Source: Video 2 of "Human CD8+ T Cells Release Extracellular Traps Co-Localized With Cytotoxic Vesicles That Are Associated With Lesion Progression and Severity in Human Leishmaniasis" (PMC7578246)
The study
The authors ask whether human CD8+ T cells, stimulated in culture, can release extracellular traps (DNA-based material outside the cell), and whether this relates to cytotoxicity and to tissue damage in human leishmaniasis.

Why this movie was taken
To follow living cells in real time. CD8+ T cells sorted from healthy donors' blood were plated with non-CD8 target cells (four CD8+ cells per target) and stimulated with anti-CD3/anti-CD28; ionomycin and EthD-1 were added after 14 h. Pink: CFSE, loaded into targets only. Light blue: EthD-1, which enters cells with damaged membranes and brightens on binding nucleic acids. Confocal, one image every 10 s, from 14 h 16 min to 14 h 30 min of culture, played at 30 frames per second. No scale bar in the movie panel. Panel A is the movie, with an arrow added by the authors. B (frame montage), C and D (enlargements with intensity profiles, distance in µm) are static; their labels are the authors' interpretation, so describe A only.

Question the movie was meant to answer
What, if anything, changes over time in the two stains, inside and outside the cells, and where?

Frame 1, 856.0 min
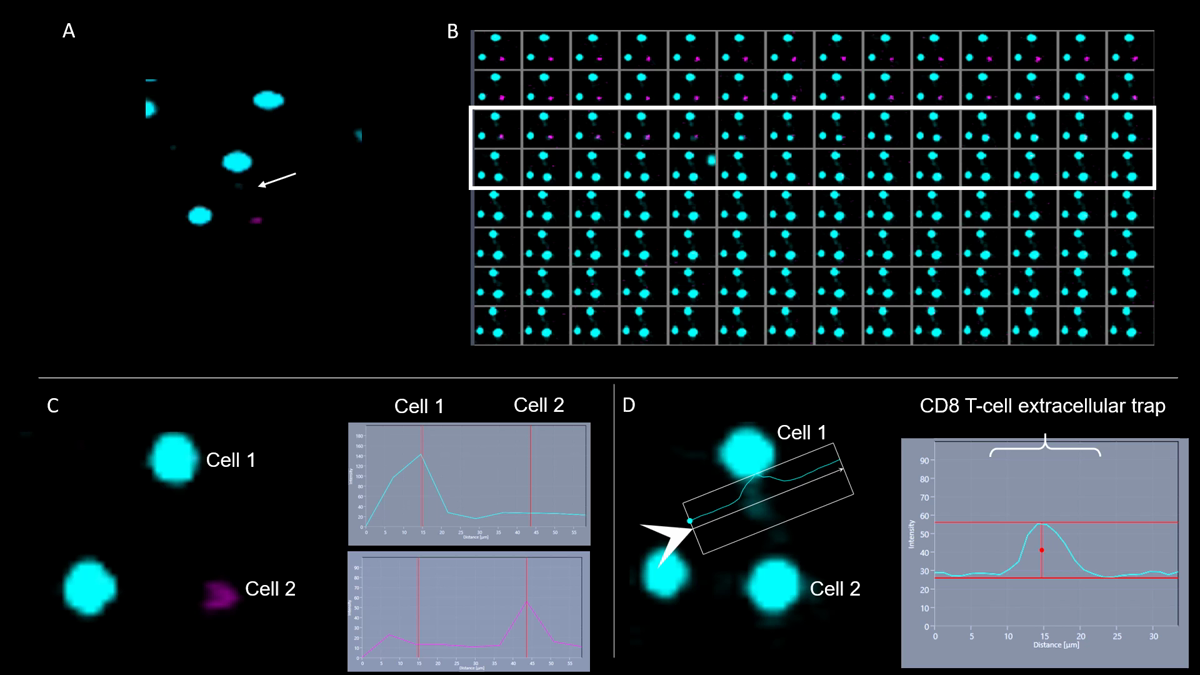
CD8+ T cells normally kill by contact: T-cell receptor engagement raises calcium, and lytic granules deliver perforin and granzymes into the target. Here anti-CD3/anti-CD28 has activated them for 14 hours without requiring specific antigen, and ionomycin now raises calcium in every cell, targets included. In neutrophils, calcium ionophores can drive chromatin decondensation and DNA release; the experiment asks whether CD8+ cells also put out DNA, and what happens to nearby targets.

Already, several cells have lost membrane integrity: their compact, rounded bodies are filled with EthD-1, so the dye has reached their nucleic acids. They show no CFSE, which makes them probable CD8+ cells, though a target that leaked its CFSE, or one whose CFSE is hidden under such strong EthD-1, would look the same. One small, dim CFSE-positive target lies near two of them and excludes EthD-1, so its membrane is probably still intact. Between it and the nearest EthD-1-filled cell above, close to that cell's edge, sits a very faint EthD-1 patch. This could be a little extracellular DNA, but debris or an out-of-focus fragment would fit equally well, and a similar speck lies elsewhere. Living CD8+ cells carry neither stain, so any present are invisible.

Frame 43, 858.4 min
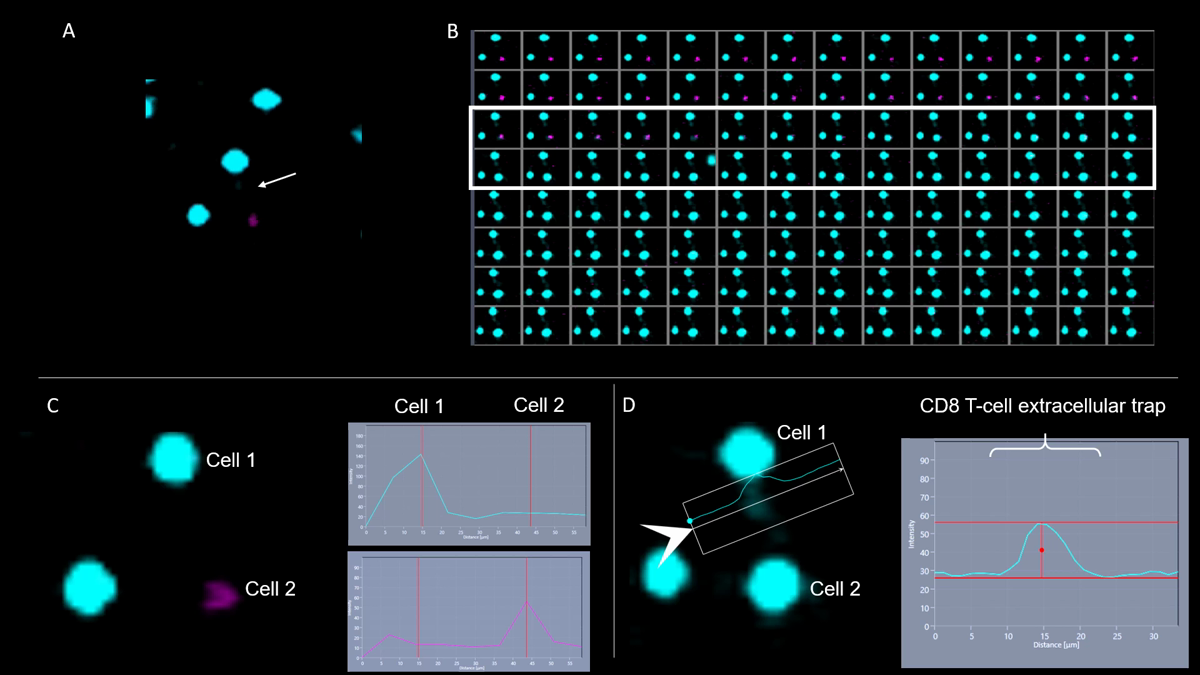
The target is still holding its membrane barrier more than two minutes on. It keeps its CFSE, which is bound to proteins inside the cell, and shows no lasting EthD-1; its changing outline and brightness are no more than frame-to-frame flicker. No large, lasting hole has opened, despite the raised calcium expected from ionomycin. A mild perforin attack is not excluded, because in other work human perforin at doses that deliver granzymes raises target calcium while a similar dye stays out (PMC3171411).

At about 857.4 min a small, bright EthD-1 fragment sits between the target and the upper filled cell for a single image. It is probably floating nucleic acid or debris, and the target's staining does not change as it passes.

The EthD-1-filled cells hold their positions, as dead or dying cells would, and no new cell between them takes up the dye. They look rounder, but all do so together, so this is more likely an imaging effect than swelling.

The faint EthD-1 patch below the nearest filled cell fades out and returns at the same place. On average it becomes somewhat brighter while a similar speck elsewhere does not, so weakly stained material may be anchored there, but at the detection limit this does not yet show DNA being released.

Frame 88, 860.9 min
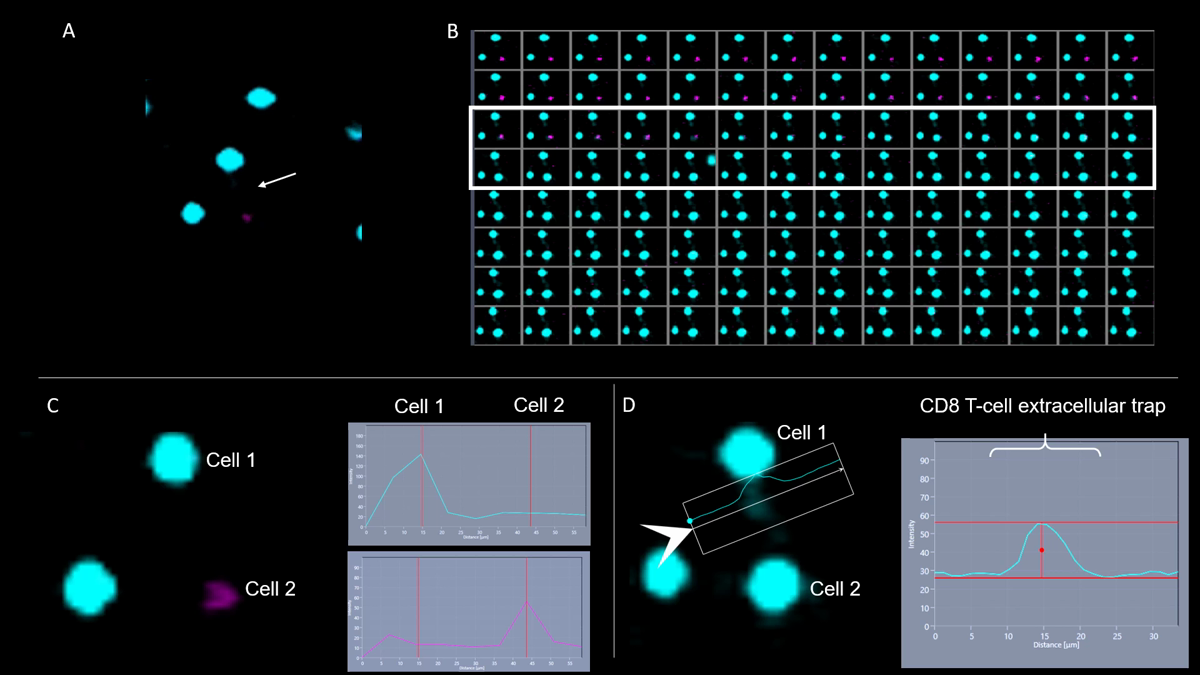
The target has still not admitted EthD-1 almost five minutes into the movie, so no lethal breach of its membrane is detectable yet. Its CFSE fluctuates from image to image, but its average has fallen by about a quarter from the highest level in this interval. Early loss of soluble CFSE-labelled protein is possible, but bleaching or a slight focus change would explain it equally well. Protein leaking through a damaged membrane should soon be followed by EthD-1 entering, which makes this a testable guess.

The EthD-1-filled cells and the target shift together by a similar small amount, which indicates drift of the field, not migration. The stained cell appearing at the edge has been carried into view and is not a new death. The faint patch below the nearest filled cell flickers but keeps its place beside that cell through the drift, and its average brightness creeps up while a comparable speck elsewhere stays level. That favours real, weakly stained material attached to the cell or dish over random noise. It has not extended toward the target.

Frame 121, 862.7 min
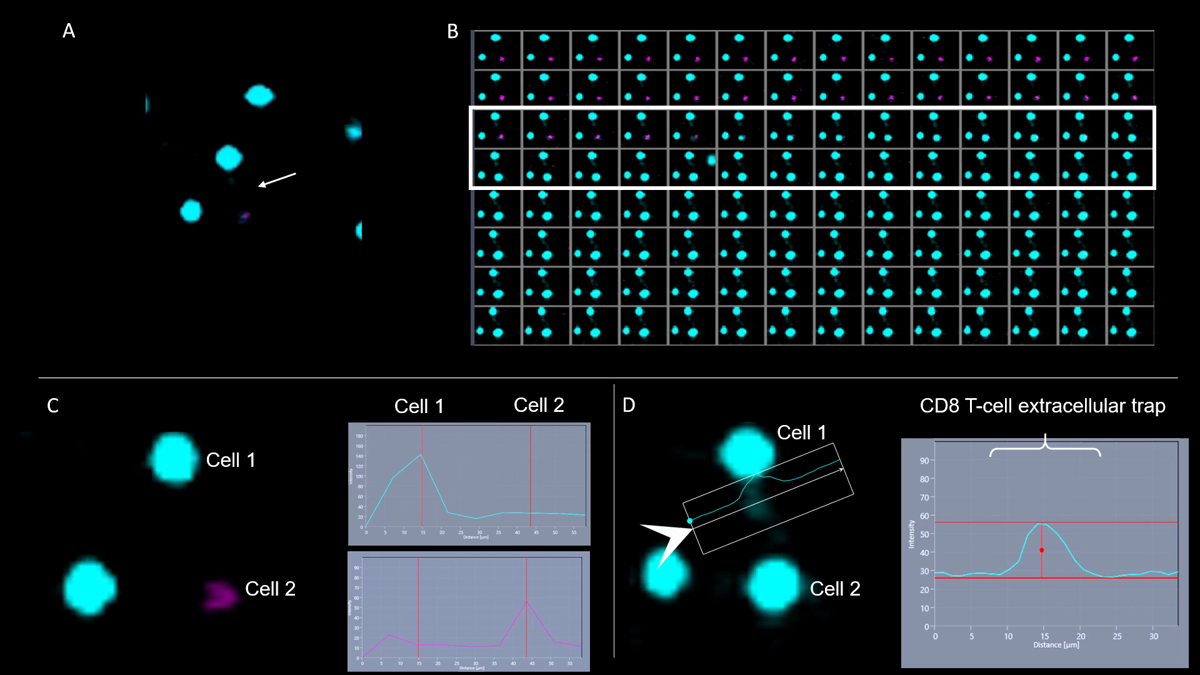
The target is probably starting to lose its membrane barrier. An EthD-1 signal first rises above background at about 862.3 min, then persists and strengthens within and beside its CFSE, greatest on the side facing the lower filled cell. EthD-1 would get in through a breach and brighten on the cell's nucleic acids. It is still weak, so the leak may be small or recent, and stained debris touching the cell is not excluded; continued brightening would settle it. In other work, CD8+ cells and perforin can give targets such a weak, cytosolic dye signal, far dimmer than the nuclear stain of necrotic cells (PMC3171411).

CFSE persists alongside EthD-1, but it has fallen through the interval to roughly half its starting level, and the fall began before dye entry could be seen. Slow loss of labelled protein through small pores would fit, though bleaching and focus remain possible because no second intact target is in view for comparison.

The patch below the nearest filled cell is a little brighter and at moments touches that cell's edge, but it remains separate from the target, so no visible DNA bridge precedes dye entry. Perforin from an unseen CD8+ cell, ionomycin-driven calcium overload or unrelated death could each have opened the membrane.

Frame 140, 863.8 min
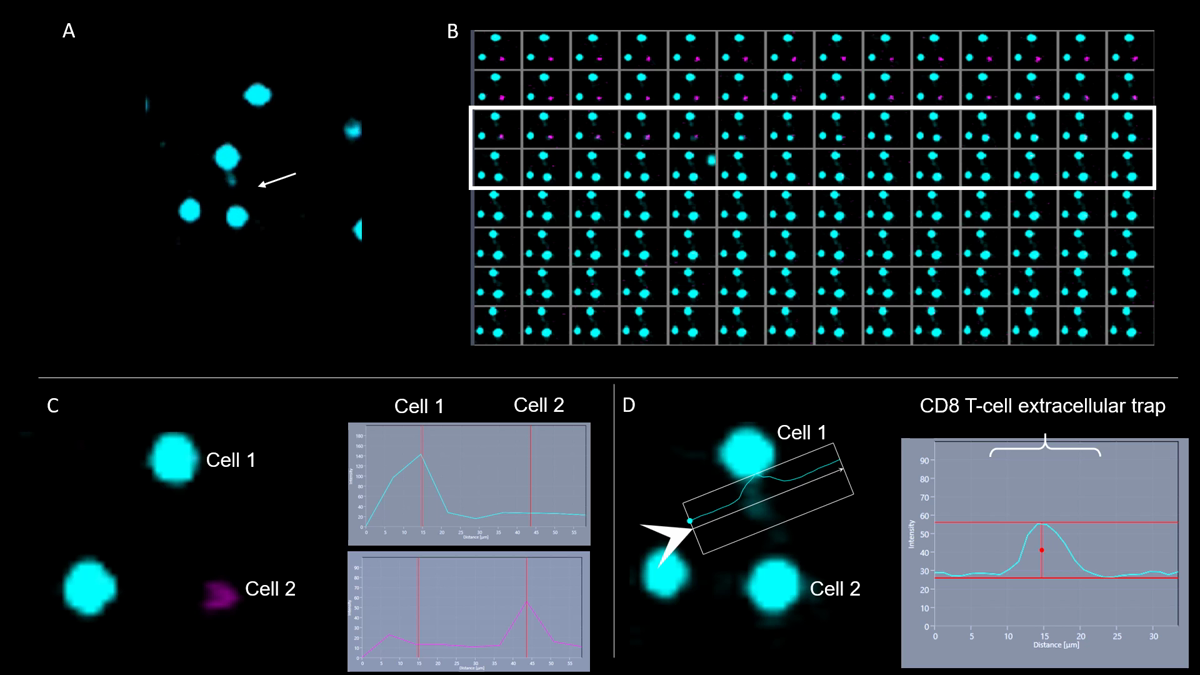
The target has now lost its membrane barrier, confirming the suspected leak. Its EthD-1 signal climbs about tenfold while still overlapping CFSE, then at about 863.5 min jumps threefold between two images and fills a rounded body, which reaches the size of the smaller dead neighbour by the end. A small breach giving way to wide permeability, with dye flooding onto nuclear DNA, would explain this gradual-then-abrupt course. CFSE disappears in the same step. Both stains showed together in the same place just before, so simple masking is unlikely; escape of labelled protein fits best, although bound EthD-1 could also quench CFSE. The filled body first appears beside the CFSE spot, on the side facing the lower filled cell, and then spreads over that place.

The patch below the upper filled cell changes first. At about 863.2 min, about six images before the target's abrupt filling, it brightens about fourfold between consecutive images, lengthens and joins that cell's edge, and it stays that way. Its neighbours do not brighten or change size with it, so flicker or focus is now a poorer explanation, and a sudden escape of nucleic acid from that cell is more plausible. It still stops short of the target, and it came after the target's first dye uptake. Visible contact with it therefore did not start the leak; whether it contributed to the final rupture cannot be told, and a shared trigger such as ionomycin remains possible.

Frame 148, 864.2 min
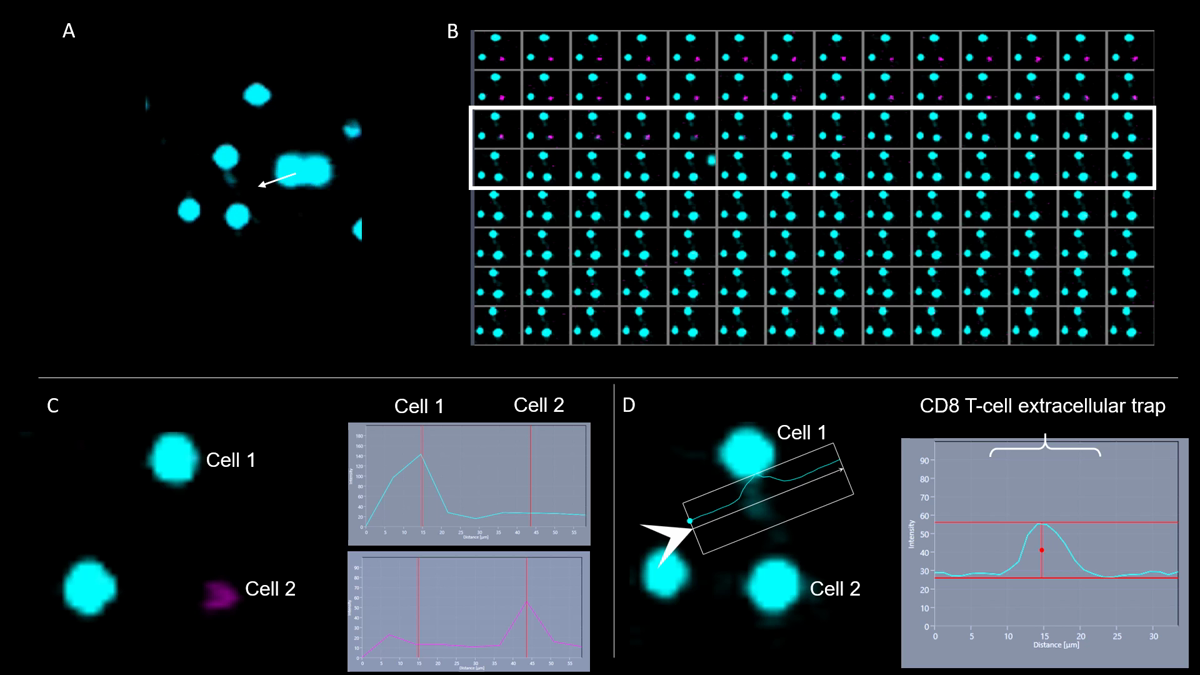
The target's loss of membrane integrity is holding: it stays full of EthD-1 and no CFSE returns, as expected if the breach is not being resealed. Its stained area grows by almost a third and now exceeds that of the lower filled cell, while the settled neighbours change by 5% or less, so dye is probably still accumulating on its nucleic acids, or the cell is swelling. Faint stain appears beside it in several images and below it in the last, which could be leaked material.

The patch below the upper filled cell keeps its connection to that cell and, on average, its brightness, while its outline shifts from image to image. Anchored nucleic acid that flexes or tilts would fit; it has not clearly reached the target.

A large, two-lobed EthD-1-filled body appears between consecutive images, with no dimmer stage like the one the target passed through. It is most likely a floating pair of dead cells, or one cell caught moving during the scan, rather than a death or sudden DNA release here. Whether it stays will tell.

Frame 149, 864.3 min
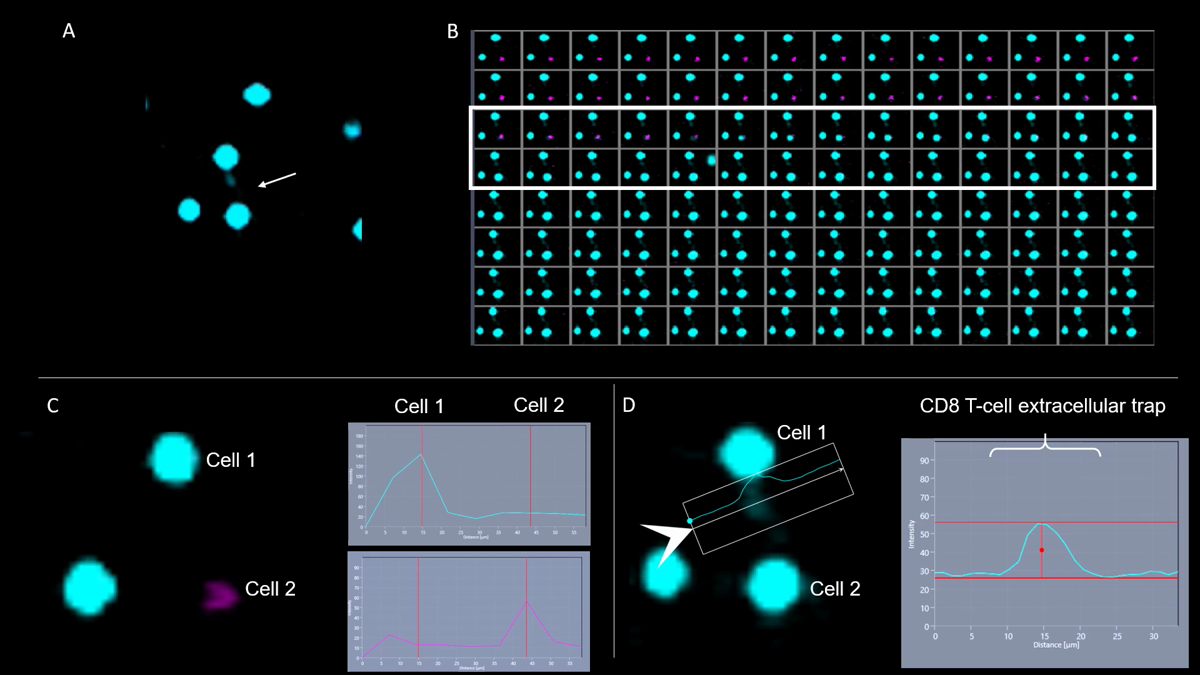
The two-lobed body has gone one image later, so it was most likely a dead cell or pair of cells drifting through the focal plane. Cells dying in place would have left their EthD-1-stained nucleic acids behind, and released DNA would be unlikely to clear completely between two consecutive images. None of the settled cells moved with it, so the event says nothing about trap release or killing here.

The target remains filled with EthD-1 without CFSE, so its barrier is still open. A trace of stain persists just below it, while the speck at its side has nearly faded; leaked nucleic acid is possible but unproven.

The patch below the upper filled cell is again narrower and better defined, still joined to that cell, which favours anchored material tilting or flexing over dispersal. An extremely faint trail may now continue toward the target. If it is real, it appears after the target's membrane failed, and could be DNA from either cell.

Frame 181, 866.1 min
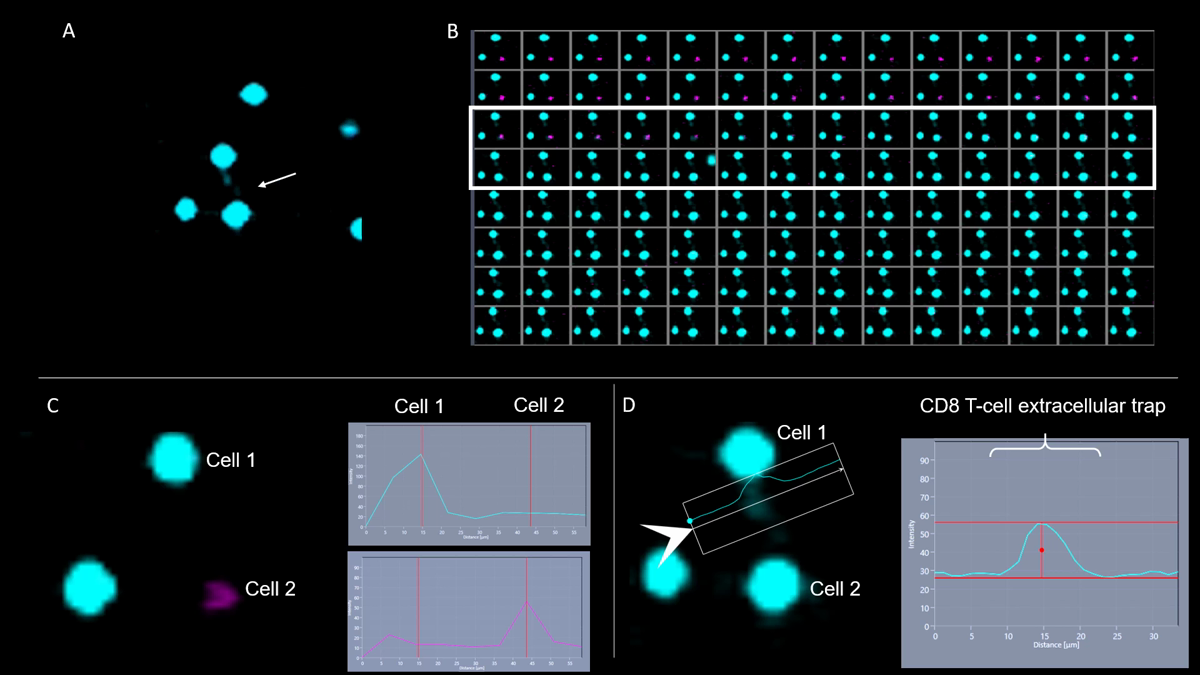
Stained material now nearly bridges the upper filled cell and the dead target, supporting the earlier suspicion of a trail between them. The patch stays joined to the upper cell while a second faint segment appears beyond it, recurring in almost every image from about 864.6 min. Averaged over the later images, weak stain continues through the gaps on both sides of this segment. EthD-1 marks it as probably nucleic acid outside the cells, a thin strand near the detection limit. It could be DNA spreading from the upper cell, DNA leaking from the target, or both meeting; the segment nearest the target becomes clear only after that cell's membrane failed, so it cannot be assumed to have caused the death.

The target's stained body grows until about 865.1 min, ending about a fifth larger than the upper filled cell and less regular, while its settled neighbours do not enlarge. This fits swelling or chromatin loosening after rupture, with more dye binding. No CFSE returns. Faint stain at its lower edge persists, and a faint stub recurs on the side facing the lower filled cell. The stub nearly reaches that cell in the last image but on average leaves the gap dark, so it is better read as a little material at the target's edge than as a second strand.

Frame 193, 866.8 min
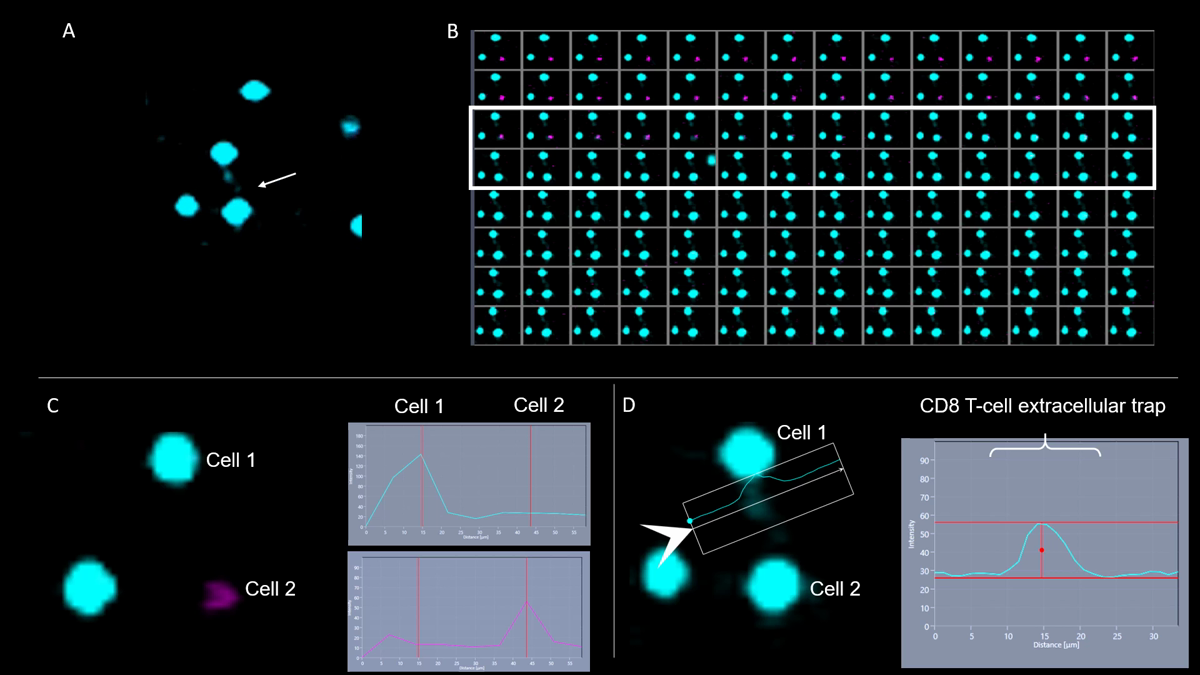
The strand between the upper filled cell and the dead target is now behaving like a stable structure. Its brighter segment stays joined to the upper cell and its fainter one keeps its place just above the target in every image, shifting only with the slight drift of the whole field. Freely diffusing fragments would probably scatter over this time, so nucleic acid anchored at one or both ends is the better explanation. The strand neither lengthens nor thickens, so the cells show no further measurable release, and its origin remains unresolved.

The faint stub on the side of the target facing the lower filled cell recurs but still does not span the gap, so it offers little support for a second strand.

The target stays permeable and CFSE-free at a steady size, as expected if dye binding or swelling has reached its limit. Faint stain stays at its lower edge, possibly leaking nucleic acid, but more distant specks also appear, so background debris or noise could contribute.

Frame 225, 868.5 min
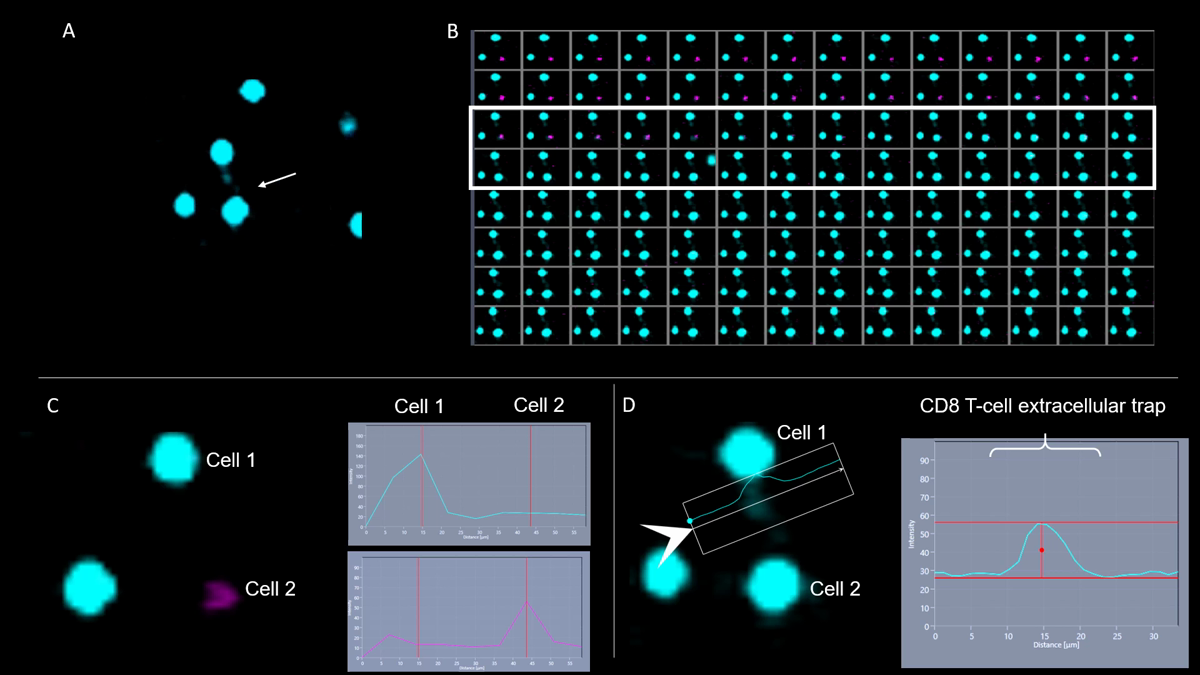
The system has reached a plateau: nucleic acid stays outside the cells, but no further release or killing is visible. For nearly two minutes the strand's brighter segment has remained attached to the upper filled cell at an almost constant average brightness, and its fainter segment stays just above the dead target in nearly every image, dimming by only about a fifth. With no advance, that slight dimming is more likely focus or flicker than digestion by nucleases, though loosening is possible. A short burst of release that then stopped fits better than continuous extrusion.

The target remains permeable, CFSE-free and about the same size, so dye uptake and swelling have probably levelled off. The stain at its lower edge persists, which strengthens the case for a little nucleic acid protruding or leaking from this cell and keeps the target as a possible source of the strand's nearer segment. The stub on its side recurs, briefly brighter at about 867.7 min, without lasting contact with the lower filled cell. That cell, dead from the start, also carries a much fainter point at its upper edge, so small protrusions need not mark an active release. A few distant specks keep fixed places, as settled debris would.

